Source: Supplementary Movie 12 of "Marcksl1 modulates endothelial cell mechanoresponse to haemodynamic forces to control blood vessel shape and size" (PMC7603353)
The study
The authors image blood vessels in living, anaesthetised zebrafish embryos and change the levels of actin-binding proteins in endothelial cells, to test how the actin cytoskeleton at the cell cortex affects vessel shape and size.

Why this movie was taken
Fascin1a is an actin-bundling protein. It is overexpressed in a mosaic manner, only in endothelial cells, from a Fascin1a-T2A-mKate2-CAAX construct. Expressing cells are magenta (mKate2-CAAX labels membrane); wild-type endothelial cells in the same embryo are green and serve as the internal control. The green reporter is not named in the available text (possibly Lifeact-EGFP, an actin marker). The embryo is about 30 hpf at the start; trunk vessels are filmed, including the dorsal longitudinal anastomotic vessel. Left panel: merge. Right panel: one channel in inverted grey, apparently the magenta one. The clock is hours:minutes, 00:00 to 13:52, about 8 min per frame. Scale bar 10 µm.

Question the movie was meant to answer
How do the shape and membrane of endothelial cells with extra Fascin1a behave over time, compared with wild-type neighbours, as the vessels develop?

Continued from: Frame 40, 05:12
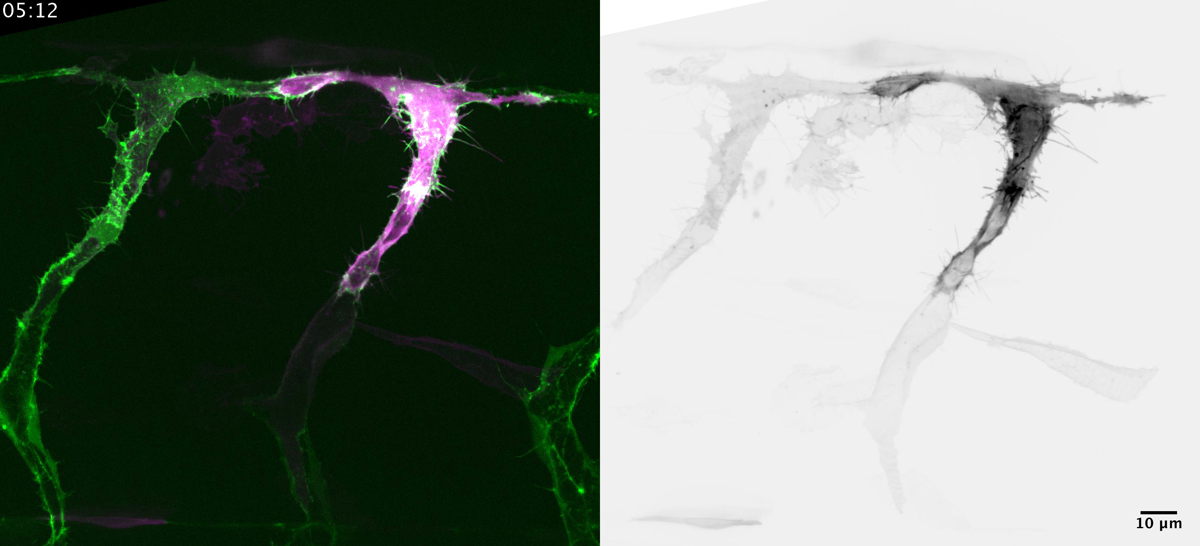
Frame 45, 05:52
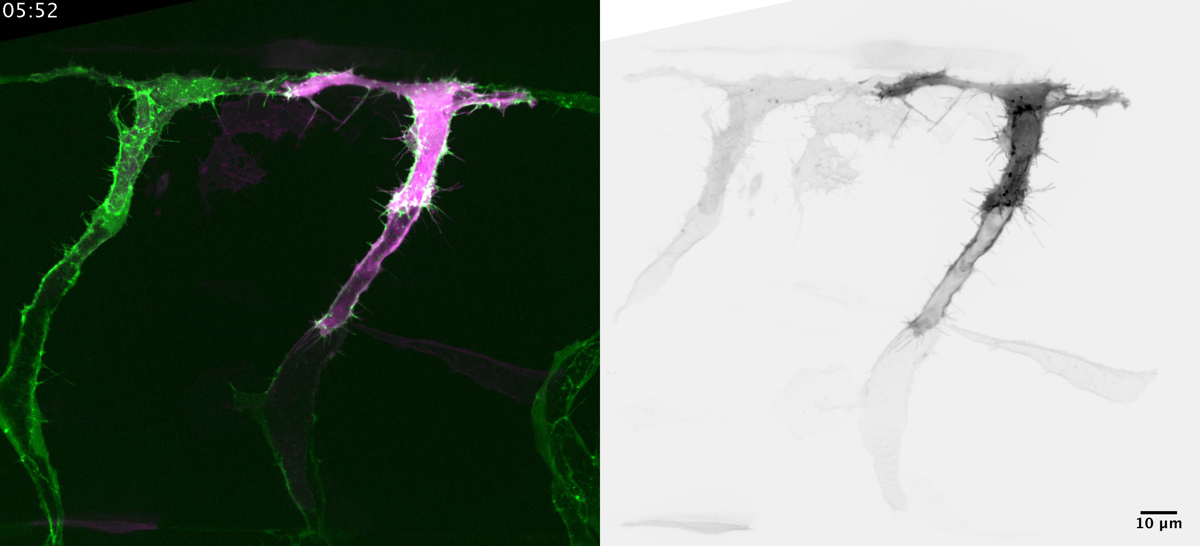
The dim ventral cell is recovering from its collapse and crawling further down the sprout, while the brightest cell largely holds position above it. By 05:20 the compartment refills to near full stalk width and its tail becomes smooth and rounded, so the squeezing I proposed at 05:12 was at most transient. It then narrows and lengthens into an even tube with membrane-rich edges. A reopening lumen would fit, but so would a thinly stretched cell.

The tail tip stays put until about 05:28, sprouts actin-rich filopodia, then advances roughly 10 µm over the weakly labelled cell, mostly by 05:44. The sprout stays continuous, and protrusion probably drives this advance. The bright cell's strands give way to a sharp, actin-rich front bristling with filopodia, which strengthens the two-cell reading.

The free arm withdraws about 5 µm, mostly early, and a long filopodium at its tip comes and goes. The joined arm holds its contact, and filopodia of about 13 µm appear along its ventral edge by 05:44; two meet at their tips by 05:52.

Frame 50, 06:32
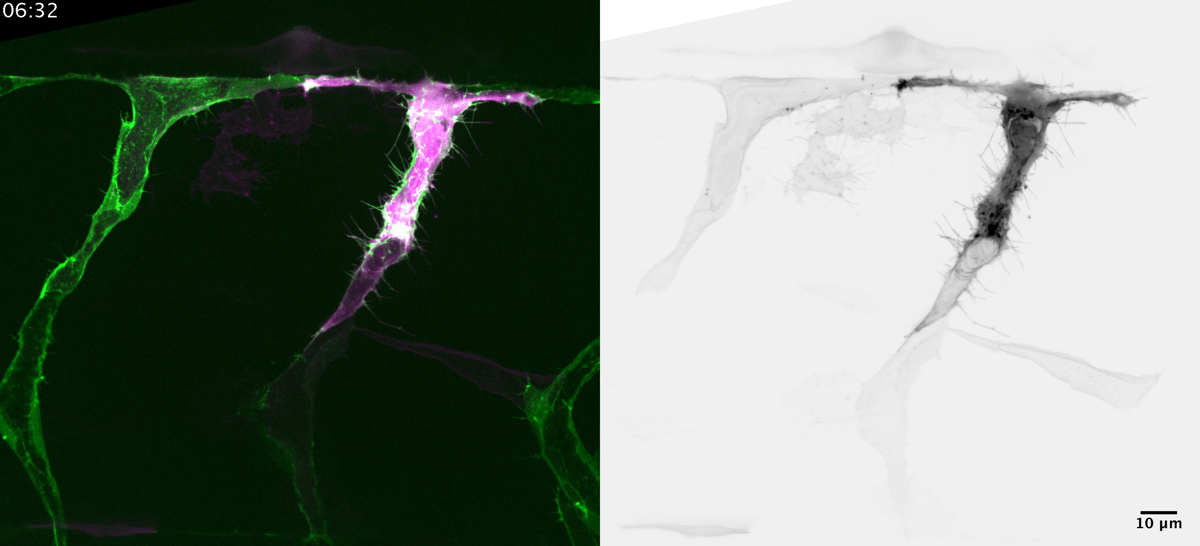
The low-expressing neighbour abruptly sheds most of its filopodia, while the strongly expressing sprout stays bristly. Between 06:24 and 06:32 the neighbour's branch point broadens into a smooth, dim-cored web outlined by the green reporter. Fluid pressure from an opening lumen could be stretching its cortex as protrusion shuts down, but no lumen or flow marker confirms this, and one frame cannot show that it lasts. The neighbour also expresses some of the construct, so this difference in timing cannot be assigned to Fascin1a; the strongly expressing cells may simply be less inflated.

The brightest cell advances ventrally by about 8 µm behind its actin-rich front, and the dim cell below shortens and tapers. Openings in the bright mass come and go; by 06:32 a rounded profile sits just below the front, a nucleus or a small chamber. The tail sends out long filopodia around 06:16, which then retract.

The joined arm thins and withdraws several micrometres, its ventral filopodia gone by 06:08, but an actin-dense tip keeps contact. The free arm's prongs merge into one slender process without net advance. It is not unattached, because the next branch's mKate2-free cell now lies along its dorsal side for roughly 20 µm, so both ends of the expressing cell overlap a partner.

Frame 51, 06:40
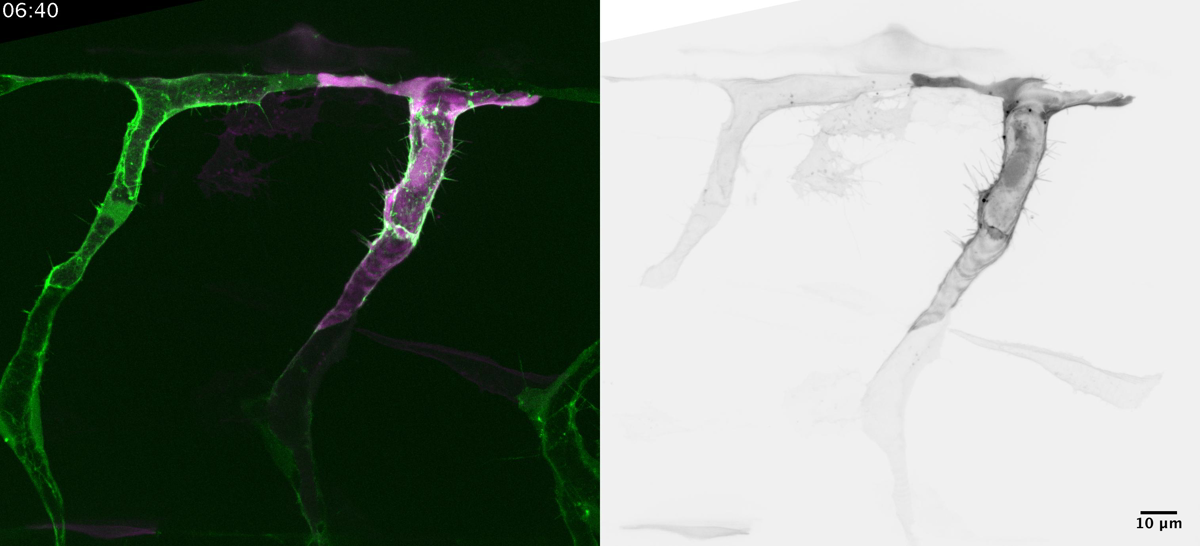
The expressing sprout now appears to inflate, about 8 minutes after its low-expressing neighbour. The brightest cell's compact mass opens into a broad tube with a dimmer core and sharp membrane edges, and the tapered cell below fills out with its tail tip in place. Fluid entering a lumen would explain this best, spreading mKate2-labelled membrane thinly around the wall, though no lumen or flow marker confirms it. An elongated brighter patch remains within, perhaps a nucleus pressed to the wall.

The neighbour stays smooth, but its web narrows into a tube of about 8 µm as its DLAV arm fills toward the contact. Fluid may be passing along the network. An actin-lined closed loop now marks the neighbour's upper stalk, as a ring of junction between two cells would.

The dense actin front between the two expressing cells likewise resolves into a thin, actin-rich band crossing the tube, strengthening the two-cell reading. The joined arm loses its actin-dense tip and becomes smooth and blunt, still in contact; the free arm smooths too. Filopodia become sparser and mostly shorter, but persist along the mid-stalk.

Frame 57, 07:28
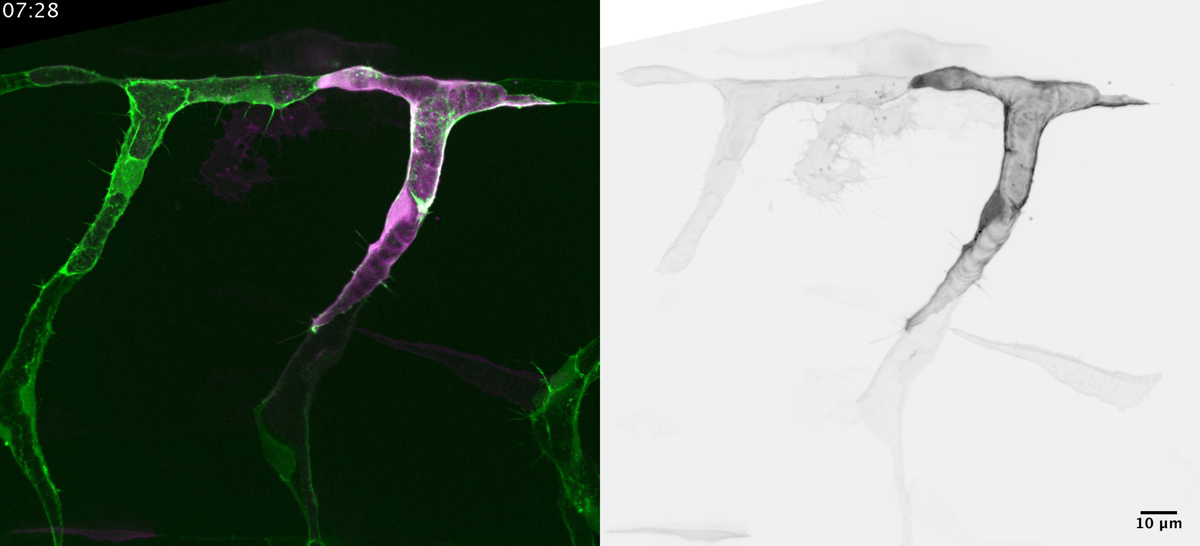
The expressing sprout stays inflated and its hollow appearance spreads into the DLAV, which strengthens the lumen reading. By 06:48 the stalk top is a smooth, membrane-lined funnel opening into the broadened base of the free arm. At the same time the mKate2-free cell lying along that arm opens into a smooth tube with its own outlined walls, so wild-type and expressing segments hollow out almost together. The funnel then narrows to an even tube as the lower cell fills out. In the joined arm, a brief actin-rich patch gives way by 07:20 to a dim-cored pocket, while the end touching the neighbour stays solidly bright. Fluid is probably redistributing along the tube, but continuity into the neighbour remains unproven. The free arm's slender tip gains about 5 µm, mostly after 07:12.

The actin band between the expressing cells becomes an oblique seam, then condenses into a compact patch by 07:28, as a junction shortening under tension might. A bright bulge beside it is probably the lower cell's nucleus, pushed to the wall.

The expressing upper stalk is now nearly bare of filopodia, while the low-expressing neighbour's arm regrows ventral ones, so extra Fascin1a does not hold filopodia out once the tube has opened.

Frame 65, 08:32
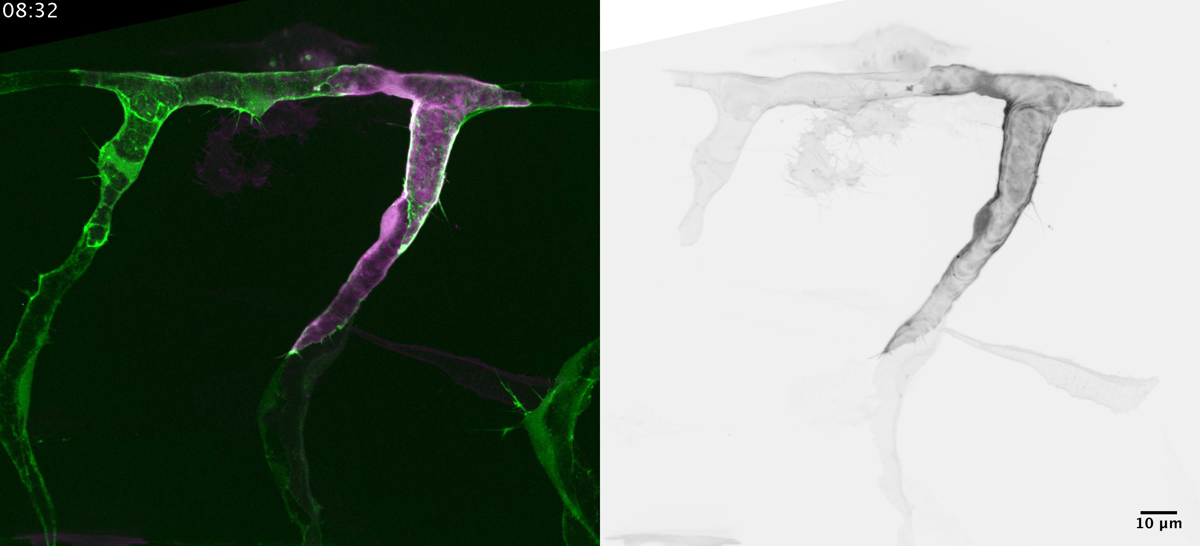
The anastomosis between the expressing arm and its low-expressing neighbour is widening into what looks like a through-going tube. The arm's dim-cored pocket enlarges toward the contact through 08:08, and by 08:24 the pinched contact opens to nearly full vessel width, edged by actin-rich strands. Merging lumens under pressure would explain this, though only a flow marker could prove continuity. A small mKate2- and actin-rich remnant persists there, probably a leftover of the old overlap.

In the stalk, the upper expressing cell slides about 13 µm ventrally past the lower cell's bulge, drawing the compact actin patch back into an oblique seam. The junction shortening I proposed at 07:28 was therefore not lasting. The overlap is lengthening, as when cells rearrange to share a tube wall.

At the other end, the free arm thickens and withdraws about 7 µm, mostly after 08:08. Around then the next segment's mKate2-free cell sends an actin-rich strand along the arm's ventral edge to the corner of the stalk, so wild-type and expressing cells are sliding over each other there too. The tail advances about 8 µm by 07:52, then holds, and the upper stalk widens. A few bleb-like beads of 2–3 µm on the upper stalk at 08:08 are gone by 08:32. The expressing cells thus rearrange and open while extra Fascin1a is presumably present.

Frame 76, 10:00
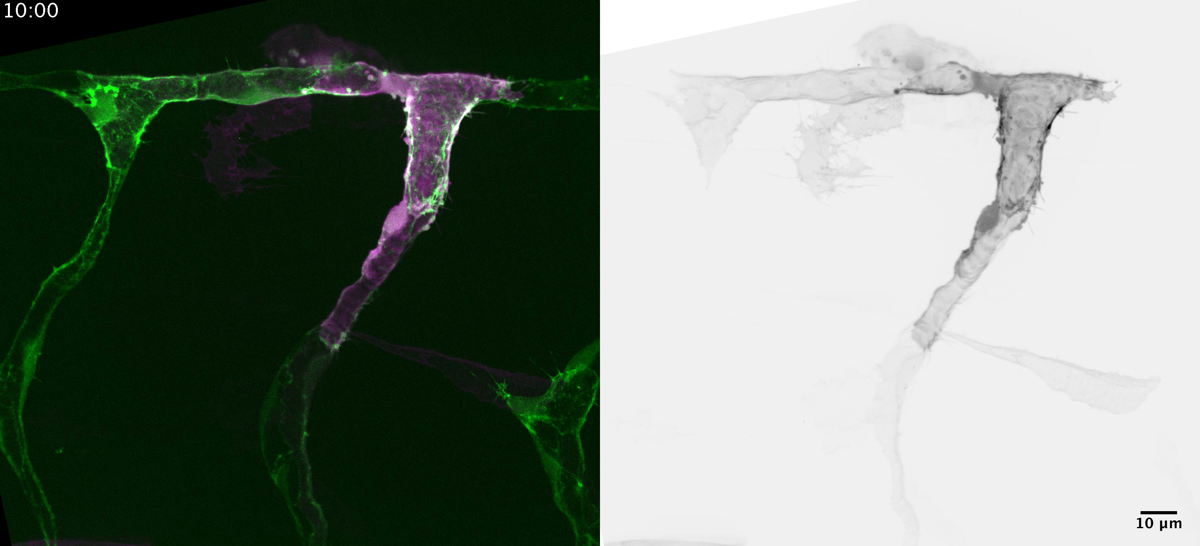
The neighbour's upper cell is hauling its rear and body dorsally into the DLAV branch point. Around 08:56 the pocket above its dense body shrinks while a broad chamber swells below it, so fluid was probably displaced past the climbing body, although merging pockets would look similar. The chamber then tapers into a triangular web, and the stalk below thins, so the space is probably being emptied or redistributed. The body, probably holding the nucleus, climbs about 15 µm to the branch corner, bearing a brush of filopodia. The cell's faint mKate2 signal withdraws with its rear by a similar distance, leaving the reporter-bright stalk below to mKate2-free, wild-type cells.

In the strongly expressing sprout, the upper cell's lower edge wavers and retreats about 10 µm, so the overlap I saw lengthening shortens again. Around 09:04–09:20 the mKate2-free cell of the next segment spreads an actin-rich sheet under the free arm into the corner of the stalk. By 10:00 the upper cell is rough with short protrusions and small rounded beads, and the lower cell is lumpier with a blunt, slightly withdrawn tail. Both sprouts remain continuous, so cell rearrangement continues despite extra Fascin1a. In other DLAVs, endothelial cells also rearrange in inflated, perfused vessels, by actin-rich protrusions at their junctions (PMC6119192).

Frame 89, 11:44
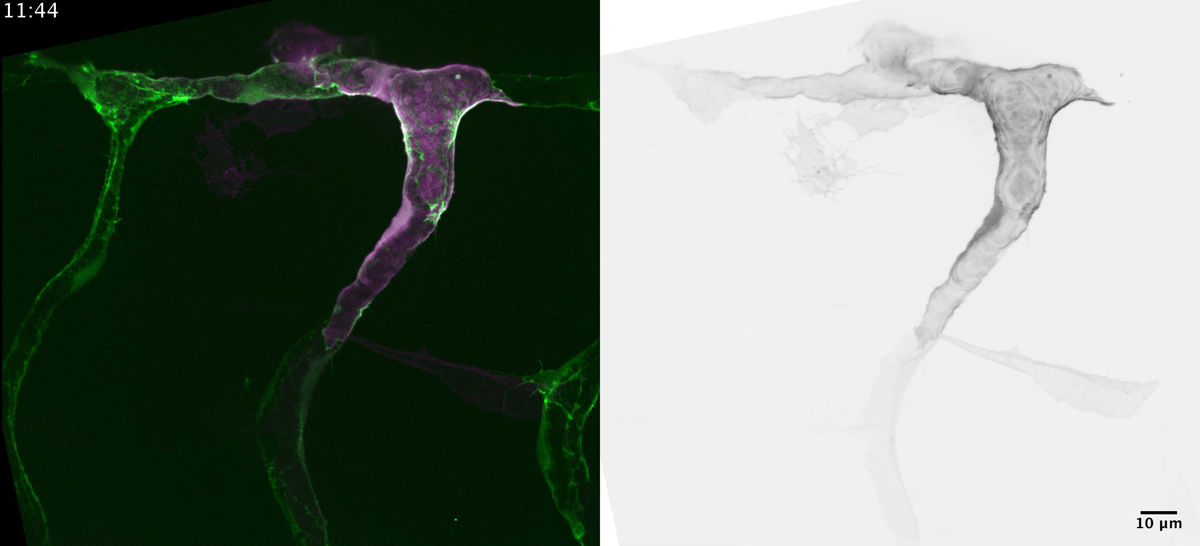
The expressing sprout is settling into a smooth tube. From 10:56 the upper cell's roughness subsides, although small mKate2- and actin-rich beads come and go, and by 11:44 the pinched neck into its joined arm opens into a broad funnel. The lower cell's rounded bulge flattens along the wall, as a nucleus pressed outward by an inflated lumen might. Ring-shaped profiles about 10 µm across are clearest in the upper stalk from 11:28. The lower one stays near the upper cell's lower edge in successive frames, so a passing blood cell is unlikely; a wall nucleus or a bulging wall cut by successive optical slices fits better, and perfusion is not shown by them. The seam and tail hold within a few micrometres, so the earlier sliding has largely stopped. The free arm thickens into a dome with a tapered tip along the next branch's ventral edge.

The neighbouring stalk changes hands. Its low-expressing upper cell withdraws its remaining mKate2-labelled rear into the DLAV, while the dense body of a wild-type cell below climbs nearly 30 µm up the stalk. The stalk regains paired walls around a dim core, so the emptying I suggested at 10:00 was not lasting. At the branch point, the compact body disperses into an actin-rich mesh by 10:56 and the adjoining DLAV narrows. Wild-type cells thus rearrange at least as far as the expressing ones, and extra Fascin1a does not prevent a smooth, open shape.

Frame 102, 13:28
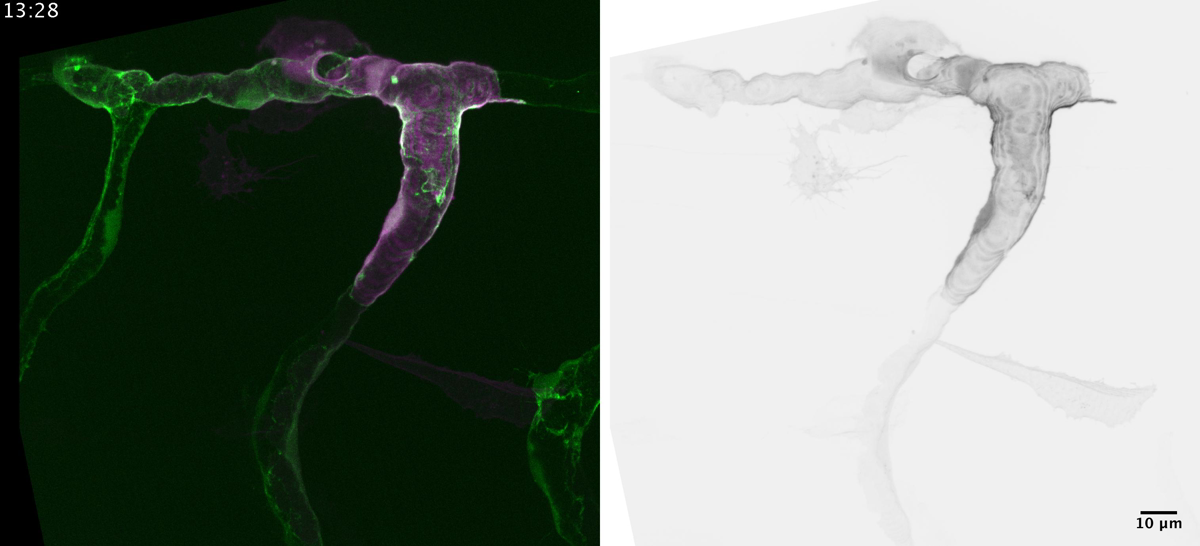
The strongly expressing cells are shortening along the sprout while their tube widens. The lower cell's tail withdraws dorsally by about 15 µm, mostly before 12:56, as its stalk broadens by several micrometres. The weakly labelled cell fills the vacated stretch as a narrower tube, so the cells probably rearrange under luminal load without breaking continuity. Stacked arcs in the wall could reflect pulsation during scanning or simply successive optical slices through a curved wall, so perfusion remains unproven.

Small mKate2- and actin-rich beads of about 2–3 µm, perhaps blebs or vesicles, dot the upper cell around 12:00 and become sparse by 12:32. Reporter-bright beads also dot the low-expressing neighbour's arm then, so they are not a sign of high Fascin1a alone. The free arm becomes blunt, leaving a thin ventral strand. In the joined arm, an actin-rimmed, mKate2-free opening about 9 µm wide is clear by 12:56 and persists as the expressing cell's end draws back, perhaps a gap between vessel strands.

The neighbour's DLAV segment also widens, with an actin-rich boundary appearing at its branch point. In its stalk the wild-type cell body climbs roughly another 15 µm, and brief stalk filopodia disappear. The expressing cells thus remain smooth and open despite extra Fascin1a, although shape continues to change.

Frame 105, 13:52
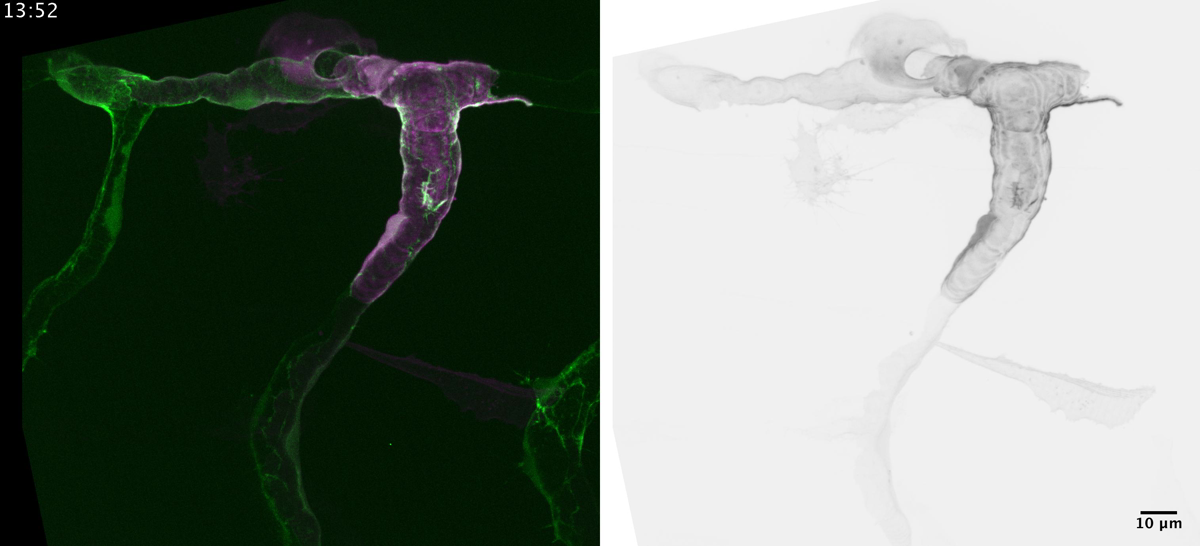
The strongly expressing tube now holds its overall shape while the actin along the internal seam between the two cells keeps turning over. At the upper cell's lower edge, actin forms a loop and streak, then tight parallel bundles by 13:36, and a branched comb by 13:44. By 13:52 the mKate2 signal shows the same comb, so the membrane is folded or fingered there. This was probably a junction or overlap being remodelled by small protrusions; without a junction marker it could be ruffling of one cell's edge.

The lower cell's likely nuclear bulge shifts ventrally by a few micrometres and its shoulder sharpens, while its tail stays put, so the rear withdrawal has paused. The curved wall profiles keep changing, consistent with pulsation or passing cells, but flow remains unproven. The free arm's thin strand hooks without clear extension, and the mKate2-free opening persists.

The unlabelled vessel nearby also reorganises its actin mesh, so this turnover is not specific to extra Fascin1a. In these cells, extra Fascin1a neither froze protrusions nor prevented a wide, smooth tube.

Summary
Endothelial tip cells bridge neighbouring sprouts to build the DLAV, then sprouts become tubes as cells rearrange and lumens apparently open. At 00:00 the strongly expressing cells, probably two overlapping ones, bristled with filopodia and already touched the low-expressing neighbour. Until about 05:52 they pulled dorsally, withdrew and re-extended their rear, and made transient filopodia up to about 20 µm. One process of about 30 µm appeared in a single frame (04:40). Their free arm came to lie against a wild-type cell, overlapping it by roughly 20 µm at 06:32. The neighbour smoothed and developed a dim core at 06:32, the expressing sprout followed at 06:40, and the wild-type DLAV segment opened at 06:48. The joined contact widened by 08:24. From about 09:00 the neighbour's upper cell drew its rear into the DLAV, and a wild-type cell climbed into the vacated stalk. From 11:44 the expressing tube smoothed and widened, its tail retreating about 15 µm by 13:28. Luminal pressure probably drives the widening, but without lumen, junction or flow markers this remains inferred.

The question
The movie answers this partly. Strongly expressing cells protruded, formed contacts, rearranged and became a smooth, wide tube, so extra Fascin1a blocked none of these (00:00, 02:24, 05:12, 07:28, 13:52). Their filopodia were often longer than the neighbour's (02:08–04:40), but that neighbour's upper cell is itself a low expresser, and an mKate2-free cell in the third sprout made a process of about 24 µm (02:56). Great length is therefore not shown to be a Fascin1a effect. The expressing filopodia turned over quickly and became sparse after inflation, whereas the wild-type third sprout still made filopodia of about 15 µm at 11:12. Blebbing stayed slight: one rounded bulge (02:32–02:48) and beads of 2–3 µm that came and went after inflation (08:08, 10:00, 12:00). In the same study's Marcksl1a movie, expressing cells carried larger rounded blebs. At 13:52 the upper expressing stalk is about 15 µm wide, against 5–8 µm for the neighbour's wild-type stalk, but one sprout cannot show that Fascin1a caused this.

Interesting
1. Filopodia became sparse on the expressing sprout as it inflated (06:32–07:28). Pressure or membrane tension could suppress protrusion, or maturation could drive both. I am moderately sure of the timing, unsure of cause. Test: image a lumen dye and filopodia while stopping and restoring flow.

2. Actin along the seam between the expressing cells reorganised repeatedly, into parallel bundles and then a comb that the membrane matched by 13:52. This could be junction-based lamellipodia, actin-rich protrusions that move DLAV cells over each other and last a median of 6 minutes (PMC6119192), too short to follow at 8 minutes per frame. I am confident of the pattern, less so of the junction. Test: VE-cadherin or ZO-1 reporter with faster imaging, with and without Fascin1a.

3. The neighbouring stalk exchanged cells: its low-expressing upper cell left for the DLAV while a wild-type cell body climbed about 40 µm between 10:00 and 13:28. Flow may guide such migration. The movement is clear; the flow link is speculative. Test: track blood cells and endothelial nuclei, then block flow or ablate one sprout.

